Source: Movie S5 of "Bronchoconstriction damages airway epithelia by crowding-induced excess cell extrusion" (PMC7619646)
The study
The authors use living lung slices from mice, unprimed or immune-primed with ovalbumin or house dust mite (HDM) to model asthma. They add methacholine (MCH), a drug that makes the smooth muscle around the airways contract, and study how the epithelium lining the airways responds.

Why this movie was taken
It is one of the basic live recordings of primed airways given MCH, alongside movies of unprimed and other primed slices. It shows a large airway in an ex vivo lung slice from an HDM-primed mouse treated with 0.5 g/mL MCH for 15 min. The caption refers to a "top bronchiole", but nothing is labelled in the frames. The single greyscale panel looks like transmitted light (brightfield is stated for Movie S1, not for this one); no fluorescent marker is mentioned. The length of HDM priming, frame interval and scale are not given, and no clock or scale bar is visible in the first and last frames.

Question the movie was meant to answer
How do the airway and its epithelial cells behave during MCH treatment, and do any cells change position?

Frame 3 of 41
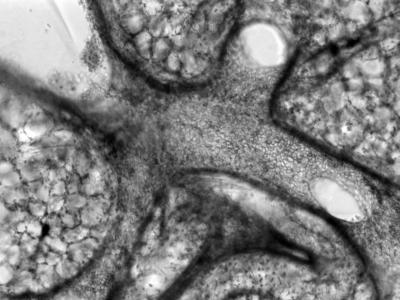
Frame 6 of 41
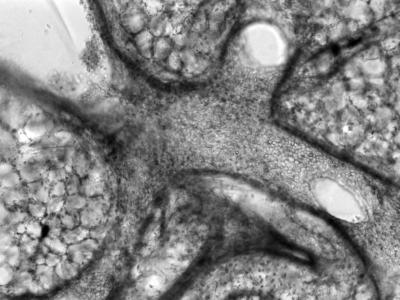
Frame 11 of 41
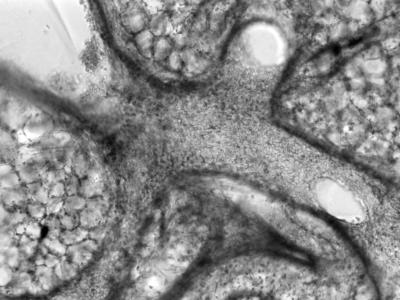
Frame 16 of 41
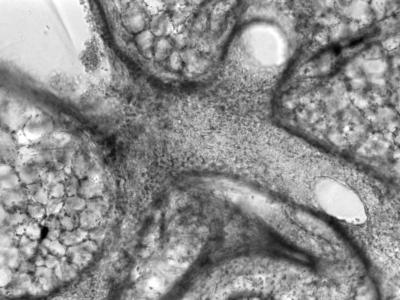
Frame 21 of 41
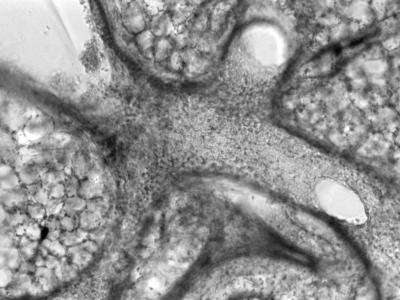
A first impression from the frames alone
A coherent epithelial sheet slides toward the junction in an airway that is not narrowing, and stays there. Seen: the patch moves with its pattern largely kept, its centre leading and its edges held near the side walls. It is fastest around frames 6-16, slows to near rest and does not spring back, while the walls hold or widen slightly and the main-branch lining hardly slides. Known: the notes record that the caption calls this occasional sheet movement unjamming after bronchoconstriction. Inference: the smooth rise and decay without return fits a partly detached sheet relaxing to a new balance at least as well as active crawling. The flow profile, with centre fast and edges pinned, suggests drag or anchorage at the side walls, which the word unjamming does not explain.

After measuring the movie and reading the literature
Airway lining slides while its airway stays open
In one airway of one lung slice from an allergen-primed mouse, a patch of lining slid toward a branch point without the airway narrowing, bunching up by about a third in front and stretching by about 40% behind; whether it was pulled or crawled was not tested.

This is one patch in one airway of one slice, and the tests that would settle its cause (focal stacks, labels, inhibitors, neighbour exchange) could not be run. The authors already report that the cells move as a sheet and call it unjamming.

The movement is real. Lining in the middle of the upper branch travels about 10-13 px toward the junction after frame 3, and 6-7 px nearer the right wall. Lining beyond the junction moves 1 px or less. On the central line, two filters and two frame strides agree, and tracking back returns within 1 px. Kymographs show continuous curved streaks.

The patch is not rigid. In 3 of 3 columns it stretches behind, by at most 40-55%, and shortens in front, to 0.62-0.76 of its length. It is fastest mid-branch and slow at the sides. The main airway widens at 2 of 2 cuts and the branch does not narrow at 2 of 2. Most widening comes by frame 7, but the slide peaks at frames 13-15, then fades to a creep without return. Constriction before frame 1 cannot be excluded.

A pull would leave stretch behind and bunching in front. Epithelium slipping after losing some basal hold, or muscle shortening along the branch mouth, would both do this. Sheets lifting off muscle in S6 make loosening plausible. The first reader's relaxation is only partly right: tension released at once should be fastest at the start, yet speed climbs for about ten frames.

Several measurements count against a simple slip. The patch's pattern keeps a match of only 0.51 over 12 frames, against 0.82 for junction lining, which strain, depth change or cell rearrangement could cause. The right wall band creeps 2.5 px, the upper oval shrinks by about 11%, and contrast behind the patch falls, so tilt is not excluded. No torn edge was found. Active migration also stays open, although compressed cultured cells were scored as unjammed at one to three days with speed rising.

None of 5 other movies repeats it, but their views could hardly show it. What remains new is the measured strain pattern and its timing after airway widening, not the movement itself. If stacks show muscle and epithelium shortening together, slipping is refuted.

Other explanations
1. Active unjamming and collective migration, the authors' reading (about 22%). For: adjacent texture moves together; the pattern loses similarity, as rearrangement would cause; speed builds gradually, as an active drive could. Against: in compressed cultured bronchial cells unjamming was scored at 24-72 h with speed rising, not within minutes and fading. Migrating sheets can also stretch and compress, so strain does not exclude it.

2. Wall tilting or out-of-plane motion (about 15%). For: the mouth is curved; the right wall band creeps 2.5 px; the upper oval shrinks about 11% and contrast behind the patch falls. Against: parenchyma at right is nearly still after frame 3, and a tilt would have to foreshorten one part and lengthen its neighbour. No focal stack exists to test it.

3. Focus or brightness change without real motion (about 5%). Against: following the motion raises the 12-frame match from 0.26 to 0.51, and kymograph streaks are continuous.

4. Surface mucus or debris sliding over fixed cells (about 2%). Against: graded flow held at the sides; not tested.

5. Stage drift or splicing (about 1%). Against: regions move differently and parenchyma matches at 0.99 per frame.

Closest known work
PMC7619646 (opened, passages): nearest; same movie and same sheet movement, called unjamming. Left as new: the measured strain pattern, speed course, lag after airway widening, and the untested passive alternative. PMC7542457 (opened, passages): compression makes cultured human bronchial cells migrate in packs over 24-72 h; same proposed state, different system and timescale. PMC6398478 (opened, passages): MDCK sheets detach from alginate tubes over days by contractility, blocked by blebbistatin; same idea of leaving a tube wall, not airway, not minutes. PMC4989902 (opened, passages): strain maps in methacholine-treated mouse slices; the passages retrieved do not describe lining sliding along an airway. PMC7026004 (opened, passages): irradiation-induced unjamming in culture. PMC8316442 (opened, search terms gave no match): so nothing is claimed from its content. PMC10151827 (not opened, abstract only): unjamming in cultured bronchial cells.

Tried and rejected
One-patch phase correlation gave only about 5 px in the branch because it averages a gradient. Coarse long tracking closed poorly. A fine tracker returned no output. Single-frame speeds alternate strongly, so two-frame steps were used. A rigid sheet is rejected by the strain; relaxation released all at once is rejected by the rising speed. Tracking in five other movies was dominated by bulk motion and false lumen vectors. No physical speed is given because there is no scale. A torn trailing edge was looked for and not found.

